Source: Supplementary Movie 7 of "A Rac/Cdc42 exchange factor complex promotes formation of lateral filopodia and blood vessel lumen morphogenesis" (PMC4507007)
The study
The authors seed human umbilical vein endothelial cells (HUVEC) onto a confluent layer of human dermal fibroblasts, a coculture in which the endothelial cells form tubules. They deplete individual Rho GTPases or their activators and test what each does in tubule formation.

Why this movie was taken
It is the control for a companion movie of HUVEC depleted of the GTPase Rac1 by shRNA. Here the HUVEC carry an empty EGFP lentivirus (no shRNA). Green is EGFP filling the endothelial cells; the fibroblasts are not labelled, so they are not expected to show. Single panel, time-lapse microscopy, probably starting 5 days after seeding (the caption says "as in Supplementary Movie 5"). About one frame per hour; the printed clock runs from 00:00:00 to 28:00:28, read as about 28 h. No scale bar is given.

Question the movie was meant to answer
How do the shape, protrusions and arrangement of control endothelial cells and tubules behave over about 28 h, as a baseline for comparison with Rac1-depleted cells?

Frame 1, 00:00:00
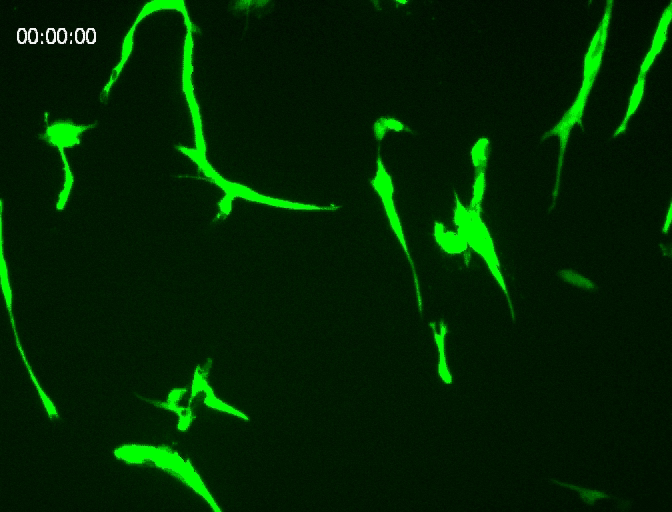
Endothelial cells are partway through assembling tubules here, with short cords and isolated cells not yet joined into a network. The HUVEC sit on a confluent fibroblast layer that fills the dark spaces unseen. In cocultures like this, fibroblasts supply matrix and growth factors such as VEGF and HGF, and endothelial cells elongate, migrate, adhere end to end through VE-cadherin and sprout branches, some later forming lumens. Rho GTPases steer this: Rac1 typically drives branched-actin protrusion, Cdc42 contributes to filopodia and polarity, and RhoA drives actomyosin contraction. These cells carry empty vector, so they should show normal protrusive behaviour against which Rac1 loss can be judged.

The longest cord arches over and runs down to a fork, where it bears short side spurs and tapers to a fine free tip, as expected of a multicellular tubule with sprouting ends. Another cord near the opposite side splits into thin processes at its end. Between them, spindle-shaped cells are strongly polarised, while compact clusters with stubby or curled arms probably hold a few cells not yet aligned. EGFP fills the cytoplasm, so dim cells are probably thinner or weaker expressers; it marks neither junctions nor lumens, leaving cell number and hollowness unresolved. A single frame cannot tell extending tips from retracting ones.

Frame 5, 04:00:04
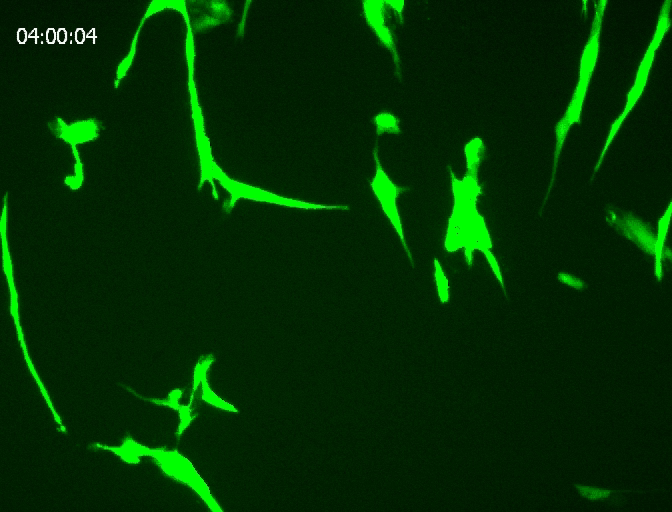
The endothelial cells are remodelling by migration and selective protrusion, with cords lengthening at some tips while weaker branches are withdrawn. In the central cluster, the curled cell folds against its neighbour within the first hour or two. The gaps between them then close into a broad, compact mass, probably through spreading and new cell-cell adhesion, though EGFP cannot show junctions. The small cell below travels steadily toward this cluster, losing its forked front and shortening. Attraction by a local cue or guidance along fibroblast matrix could both explain that.

The blunt cord end near the bottom narrows and sends out a thin leading process by 2 h, while the neighbouring cord's tip advances toward it. They remain separate. A process from the small branched cluster now nearly meets the same cord. Elsewhere, one cord tip clearly extends, whereas the central spindle cell pulls in its tail and the long cord reabsorbs spurs at its fork. Such turnover fits protrusion balanced by actomyosin retraction, but GTPase activity is not measured here.

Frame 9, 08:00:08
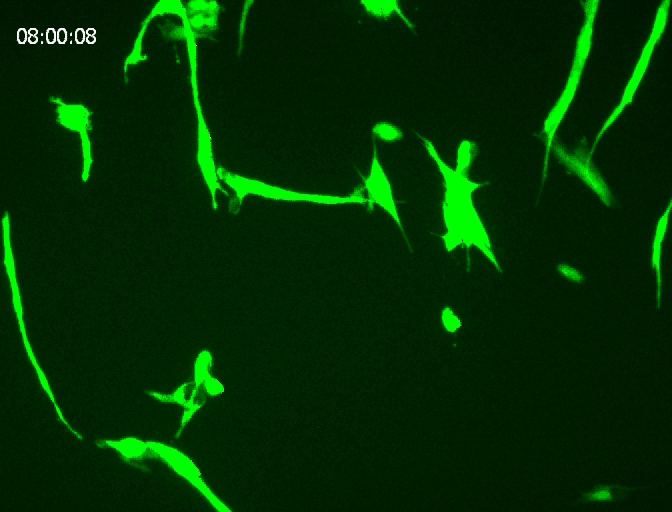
The endothelial cells are now testing contacts with one another, keeping some and dropping others. The long cord's free branch advances onto the spindle cell by about 6 h and stays there, with small protrusions at the meeting point. Over the next two hours its attachment at the fork narrows to thin links that never break, so the branch is probably a distinct cell under traction between two partners, holding both. By contrast, the small oval cell above the spindle, already tied to it by a fine thread, sends a process to the central cluster's arm at about 6 h, then pulls back within an hour, suggesting no stable adhesion formed there.

A dim, broad cell migrates front-first to the two cord tips and overlaps both by 8 h, though overlap does not prove junctions. The small cell below the cluster reverses away and rounds up, which weakens the earlier idea of steady attraction. The two lower cords narrow their gap but remain apart.

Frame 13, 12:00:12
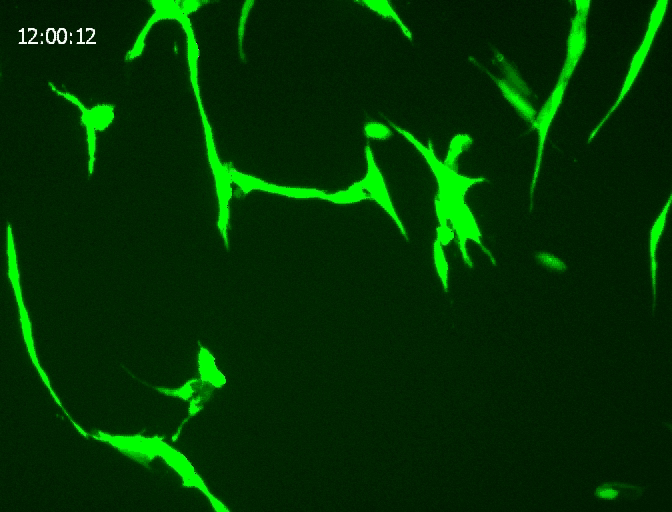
The endothelial cells are now turning some tentative contacts into continuous cords, while others prove transient. The rounded cell below the central cluster repolarises within an hour, extending a forked front toward the cluster, then advances and meets its lower edge by 11 h. By 12 h it lies against the cluster as a tapered extension, which revives the idea of attraction, though matrix guidance remains possible. The branch bridging the long cord and the spindle cell holds at both ends and its junction with the cord thickens, so this contact is being consolidated. The cord itself also grows a tip past the junction.

The two lower cords narrow their gap to a sliver at 11 h and meet by 12 h, probably by tip-to-tip adhesion, although EGFP cannot show VE-cadherin junctions or a shared lumen. The cluster's arm touches the oval cell above the spindle at 10–11 h, but the two are apart again at 12 h.

The dim cell crosses beneath or over one cord, trailing a thin tail, and leaves the second cord, whose tip then shortens. Its overlap was therefore transit, not a lasting bridge.

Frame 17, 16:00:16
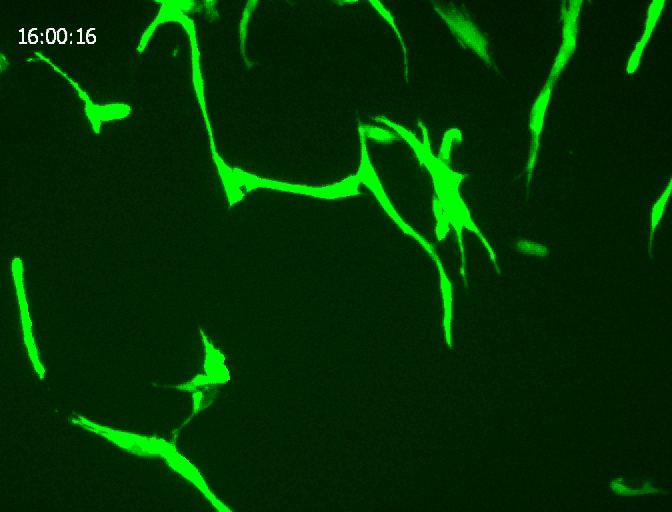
The endothelial cells are extending the network by capturing a neighbour, while a join that seemed made fails. The spindle cell's lower end fans out at 13 h, probably an actin-rich leading edge, and meets the small cell beneath the central cluster by 14 h. That cell slides off the cluster, and by 15 h the two form one smooth, lengthening cord, so the small cell has switched partners. At the spindle's upper end, the fine thread that has tied it to the oval cell since the start abruptly thickens at about 14 h into a broad arm, probably as cytoplasm moves into an existing process rather than through a new contact. The cluster's arm comes to overlap the oval cell again by 16 h; a closed loop is not proven.

The two lower cords part between 14 and 15 h, so their tip-to-tip contact was transient. One recoils into a short, blunt rod, consistent with actomyosin contraction outpulling weak adhesion. The branched cluster's process now appears to touch the other. The long cord resorbs its tip into a broad junction, leaving the bridge as its continuation.

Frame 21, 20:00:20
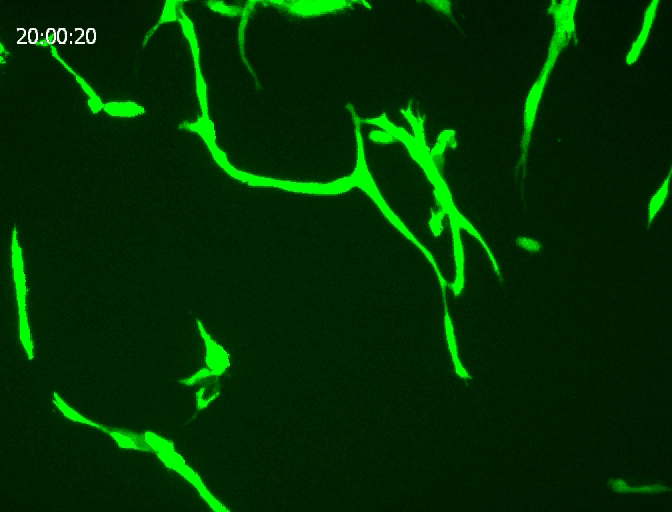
The endothelial cells are closing a loop and straightening the cords around it. The central cluster's lower leg reaches the spindle-derived cord at about 18 h through a fine process, which then thickens and holds to 20 h. With the cluster's upper arm now touching the spindle's upper process, the outlines enclose a mesh, though overlap at either end could mimic a join. The cluster itself slims into a cord with branched tips. Below the new contact, the former small cell keeps advancing while its link thins, probably as its traction stretches the cord.

The long cord's broad junction smooths into an even curve by 19 h, consistent with tension along a continuous tubule. A side spur then sprouts higher up, so protrusion continues even on established cords; a cell moving along the cord could also explain that shift.

The branched cluster's process withdraws, so its apparent contact was transient. Beside the arched end of the long cord, a compact stalked body draws in its stalk, and at 19 h a cleft splits it into a smooth rod and a thin-armed neighbour; these are probably two cells separating, although a division is not excluded. The blunt rod near the lower cords moves away and tapers at its front; the lower cord's tip advances after it without rejoining.

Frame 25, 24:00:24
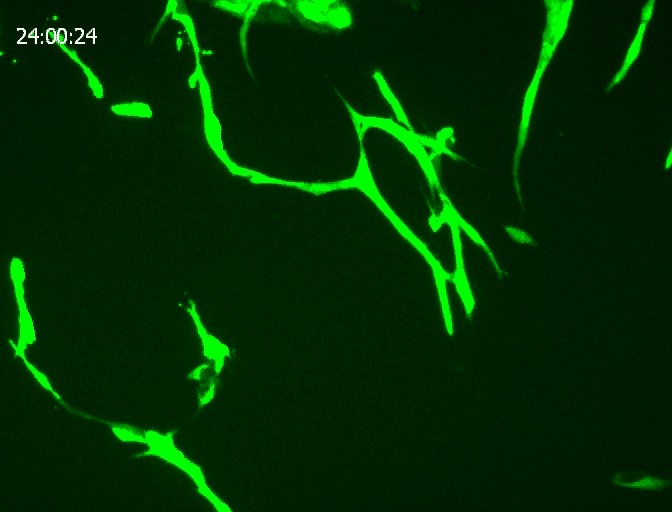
The endothelial cells are keeping the mesh and repairing a broken contact, while load on the cords begins to expose weak points. The upper join holds and smooths into a continuous arch, taking in the small oval cell, and the lower bridge also persists while the cluster's leg pushes past it as a second free tip; chance overlap is now less likely. Yet the cluster-derived side thins and frays midway by 23–24 h, probably where neighbouring cells are pulling apart. Its branched upper tip becomes one straight arm. The cell hanging below the loop advances until about 22 h, then shortens while its link thickens, so it is probably drawing its mass back toward the cord.

The lower cord's tip draws close to the blunt rod at 22 h, touches it through a fine thread at 23 h and is firmly joined by 24 h, although its lead cell now trails a thin, dim strand to the cord behind. The two cells beside the long cord's arched end are fully apart from 21 h.

The long cord resorbs its spur, and its bridge to the mesh thins by about a quarter while the upper part stays thick. Small detached fragments beside that upper part from 23 h could be retraction remnants or pieces of a dying cell.

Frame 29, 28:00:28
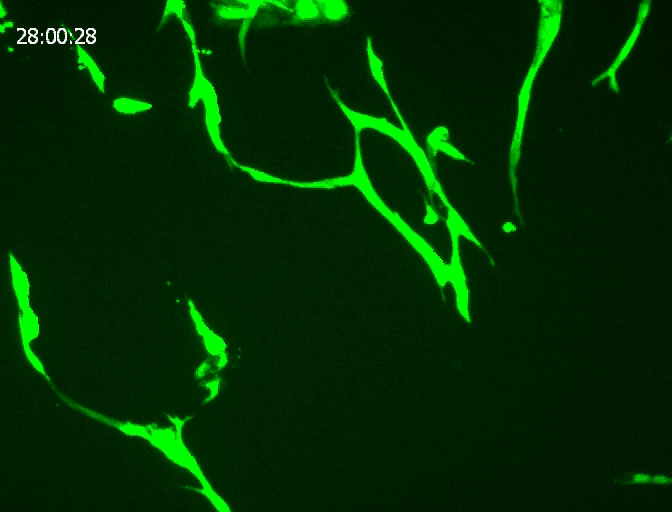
The endothelial cells keep the mesh to the end of the movie, consolidating one corner while individual cells still protrude, retract and probably divide. The cell hanging below the loop shortens steadily and is largely absorbed by 27 h, leaving a fine remnant as the junction and the spindle-derived side broaden while the bridge thins further. This fits actomyosin-driven retraction with mass moving into that side. The frayed side stays thin but does not break, so its adhesion apparently withstands the load. Beside it, the hooked cell loses its side links to the arch, keeping only a dim stalk.

The cluster's upper arm migrates outward, fanning and forking at its front before narrowing by 28 h, while its link to the arch stretches thin. New forked protrusions also form at another cord's tip and on the lower cord, whose contact with the rod holds.

A solitary cell far from the mesh draws in its processes, compacts and brightens by 27 h, and by 28 h has become two side-by-side bodies still joined at their base, probably daughters in cytokinesis. The dim cell between the mesh and a cord tip also rounds and brightens abruptly between 26 and 27 h, its outline halving by 28 h; shrinkage and death or mitotic rounding would both fit, as it has not split. As the control, these cells combine lasting cords with ongoing branching and selective retraction.

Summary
HUVEC on a fibroblast layer build tubules by polarising, migrating, protruding toward neighbours and keeping only some contacts; adhesion and actomyosin tension probably decide which survive. At 0 h, cords and clusters are mostly separate. By 8 h, the long cord's branch has reached the spindle cell, and it remains there as a bridge without ever losing its hold on the cord. The spindle cell and the small cell beneath it form one cord by 15–16 h, after that small cell leaves the central cluster. The cluster's lower leg meets this cord at about 18 h, and with the upper join the outline becomes a mesh that persists to 28 h. Other contacts fail: the two lower cords meet by 12 h, part at 14–15 h, then join again at 23–24 h. Tips keep extending, forking and retracting throughout. The mesh therefore arises mainly by rearrangement of existing cells; the one probable division, at 27–28 h, is in a solitary cell away from it. EGFP reveals neither junctions nor lumens, so continuity and hollowness remain unproven, and Rho GTPase activity is not measured.

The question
Control cells are mostly elongated and polarised, with tapered or forked tips and some compact clusters. They extend and withdraw protrusions over hours, yet assemble lasting cords: compare separate cells at 0 h, the bridge at 8 h, the spindle-derived cord at 16 h, the near-closed loop at 20 h and the retained mesh at 28 h. Forked tips at 28 h show that protrusion continues after cords form. The movie answers the question clearly in qualitative terms, but only partly as a baseline: it is one field without a scale bar, and hourly sampling misses rapid protrusions. Another control field from the same study also closes a loop, at about 22 h, but opens one side by about 30 h, so loop formation recurs while persistence varies. This movie cannot show what Rac1 does without the companion movie and replicate measurements.

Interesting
First, contacts are tested repeatedly: the lower cords join, part and rejoin, and the small cell switches partners. Even a fine thread can last, as between the spindle and oval cells from 0 h until it thickens at about 14 h. Junction maturation may set which contacts last. I am confident of the changing contacts, not the mechanism; imaging tagged VE-cadherin with a tension sensor, with and without myosin inhibition, would test it.

Second, mass seems to shift along cords. From 20 to 28 h the bridge loses about 40% of its width while the spindle-derived side of the mesh more than doubles, and the hanging cell is drawn into that side. Cells may slide within cords, or stretch under load. Confidence is moderate; mosaic nuclear labels and laser cuts with recoil measurement would separate these.

Third, cells round up with different outcomes. The small cell rounds at 7–8 h and repolarises by 9 h, a solitary cell compacts at 27 h and appears as two bodies at 28 h, and the dim cell rounds at 26–27 h and shrinks without splitting. Rounding alone therefore says little about fate, and confidence in death of the dim cell is low. A live caspase reporter with a histone marker, scored in isolated and connected cells, would separate motility, division and death.

